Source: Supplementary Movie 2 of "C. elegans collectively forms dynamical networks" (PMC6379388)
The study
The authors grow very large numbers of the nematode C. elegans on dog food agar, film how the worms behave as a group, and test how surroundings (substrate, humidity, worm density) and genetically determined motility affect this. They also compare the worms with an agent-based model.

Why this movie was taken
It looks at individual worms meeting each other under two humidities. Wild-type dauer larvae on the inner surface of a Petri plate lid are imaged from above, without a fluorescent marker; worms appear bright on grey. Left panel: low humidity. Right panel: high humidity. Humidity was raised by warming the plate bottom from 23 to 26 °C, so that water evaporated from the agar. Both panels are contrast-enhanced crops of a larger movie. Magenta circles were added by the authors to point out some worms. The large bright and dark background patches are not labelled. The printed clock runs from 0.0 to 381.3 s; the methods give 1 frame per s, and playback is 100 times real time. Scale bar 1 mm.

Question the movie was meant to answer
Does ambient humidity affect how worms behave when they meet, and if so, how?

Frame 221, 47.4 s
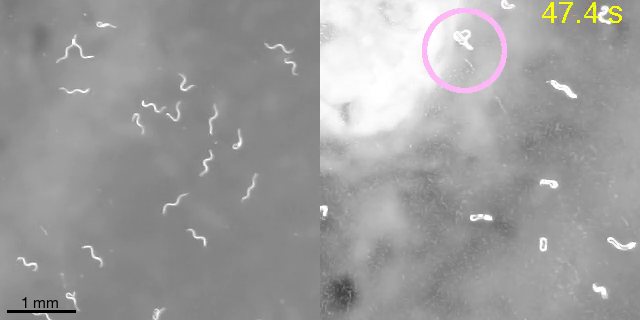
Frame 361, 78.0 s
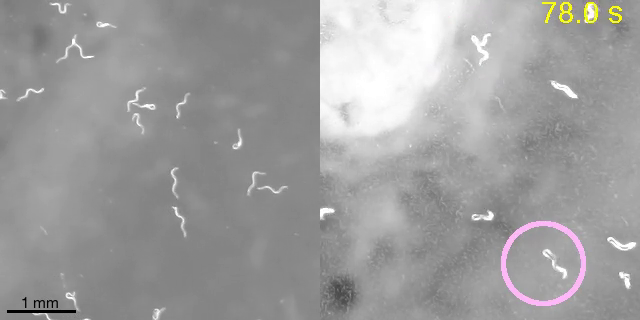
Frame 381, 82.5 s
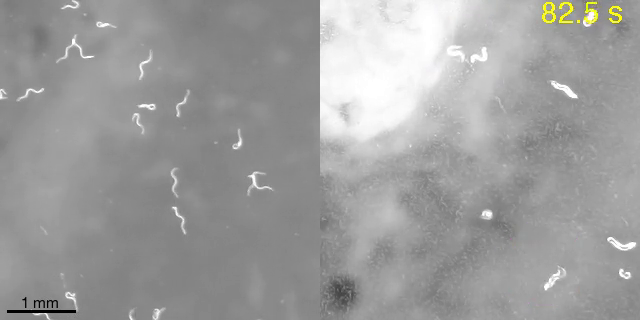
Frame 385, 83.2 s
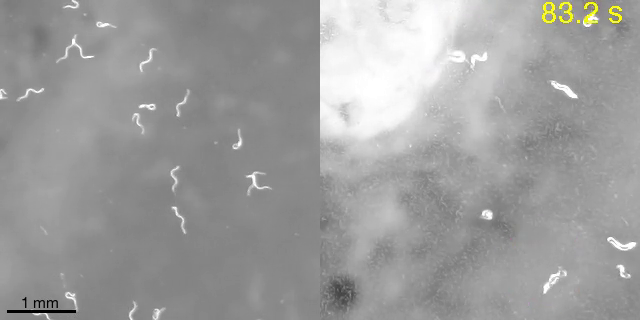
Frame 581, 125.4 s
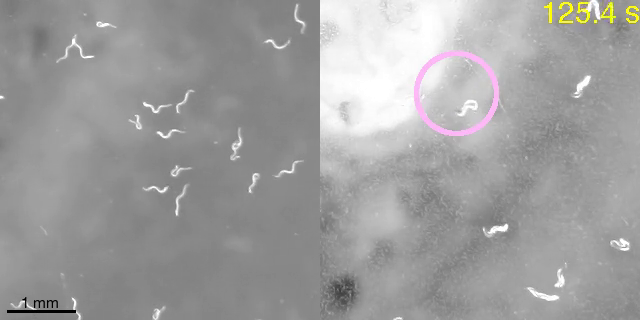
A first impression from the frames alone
Long entanglements recur at the same two places. Seen: the first long pair (about 28–80 s) and the later upper circled form (from about 116 s) lie within roughly 0.6 mm of each other. The second pair (about 73–90 s) and the later lower form (from about 169 s) are similarly close. A ring-forming larva was already turning in the lower area at the start. Faint curved marks are visible near the later lower site from the first frame, and a faint line lies beside the upper site early on. Inference: local water depth, an old track or residue, or pinned menisci may set where contacts last. Alternatively, the same one or two larvae may be persistent turners. Either would mean humidity acts through particular places or individuals, not equally on every contact.

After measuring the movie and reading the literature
Same worms probably re-meet; place looks ordinary
At one of the two places where worm pairs seem to keep forming, the same two larvae appear to have parted, stayed close by and joined again, and the surface marks there were no denser than elsewhere.

What could not be tested comes first. The crop could not be placed in the uncropped film, so contact life was not mapped against position; film depth is invisible; and no re-meeting rate was measured under low humidity. The explanation rests on two sites in one author-chosen crop.

The observation holds. Early and late circles lie 44 px (0.63-0.64 mm) apart at 2 of 2 sites, and the marks and the early ring-forming larva are real.

At 1 of the 2 sites the recurrence is the same pair. In the lower area a larva turns on the spot from the first frame. A visitor joins it at about 72 s, they part near 90 s, the visitor lies close by, and at about 168-172 s the two rejoin (partial tracks). They nearly touch at 124-127 s, and tracks have gaps, but no third worm is there in the sampled frames. At the upper site a curled larva was again there first. After the pair splits, three worms circulate until two form the later pair, so at least one partner is shared; the full pair is unresolved.

The place looks ordinary but is not cleared. Mark density at the four circle positions runs from the 3rd to the 79th percentile of the panel, the highest being the lower late site in the first window. Two visitors' contacts at the sites ended within seconds. The bright patch is probably food on the agar below (inference).

Short travel makes re-meeting likely: 95% of 20-s windows in the humid panel stayed under 0.63 mm. But so did 81% in the dry panel, with similar medians, so this does not show a humidity effect; only the fast tail differs. Automatic contact durations also failed to show longer contacts in the humid panel: the longest were in the dry panel, from one stationary group at its edge. That count is unreliable in both directions.

Seen: a pair parting and rejoining, and short travel. Untested: why they travel little, and whether water, capillarity or individual habit is the cause.

The paper says that surface tension holds colliding worms, more so when humid, and Fig. 3d shows a pair circling together for at least 620 s. It does not describe partners rejoining. Figures 1 and 4 and Supplementary Fig. 2 were not viewed; by legend they show networks and the model, not these encounters. The result is a small extension of known behaviour, and the other movies could not test it.

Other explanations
Local surface property sets contact life, about 15%. For: marks lie near both sites, and the lower late site is at the 79th percentile in the first window. Against: the other site values are 3rd-50th percentile; 2 visitor contacts there ended within seconds; the turner drifted about 0.6 mm; frame-to-frame speed is not lower near the sites (24 against 9 um/s, a check, although parked worms elsewhere and jitter of curling worms bias this). A smooth wet area is invisible here and not excluded.
Persistent turners as individuals, about 10% as a sufficient cause: a curling larva was present first at 2 of 2 sites, but T also had a brief contact, and turning imposed by the film cannot be separated from turning of the animal's own making.
Bright patch as a lid feature, under 5%: probably the food lump on the agar below (Fig. 2 legend); inference, since the crop was not placed in Movie 3.
Selection by the authors: circles and crop were chosen by them, so two places can look special. Other long-stay spots exist uncircled.

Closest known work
Nearest: PMC6379388, the source (opened). Same: capillary attachment rising with humidity, circling trajectories, a long-lived circling pair (Fig. 3d). Left as new: one pair that parts, stays close and rejoins (1 case seen), and a look at site dependence.
PMC7202895 (opened, keyword passages only): C. elegans swarms on agar; capillary menisci proposed to hold fluid, motility suppressed in aggregates. Differs: thousands of worms, oxygen and bacteria, no pair re-encounters.
The Panagrellus redivivus surface-tension study (source reference 29) was not found and not opened.

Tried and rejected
Automatic merged-blob durations were not used: identities break at circles and stationary groups dominate. They do not favour longer humid contacts: the longest events were 86, 76 and 62 s in the dry panel (all one group at the lower edge, about (44,307)) and 48 and 22 s in the humid panel, the latter being fragmented counts of the two circled pairs; 54 against 10 events of at least 3 s, at 15.4 against 8.2 blobs per frame. Frame-to-frame speed near the sites is higher, not lower, than elsewhere (24 against 9 um/s), and lower in the humid than the dry panel overall (12 against 37 um/s, includes parked worms).
Template matching of Movie 2 in Movie 3: broad maxima of about 0.87 for the right panel, at most 0.62 for the left; no placement.
Occupancy map: other long stays outside the circles, e.g. near (565,85) and (500,235); worm number uncertain.
Movie 9 map: confounded by density.
Of 5 literature searches (27, 28, 35-37) one gave a relevant paper.

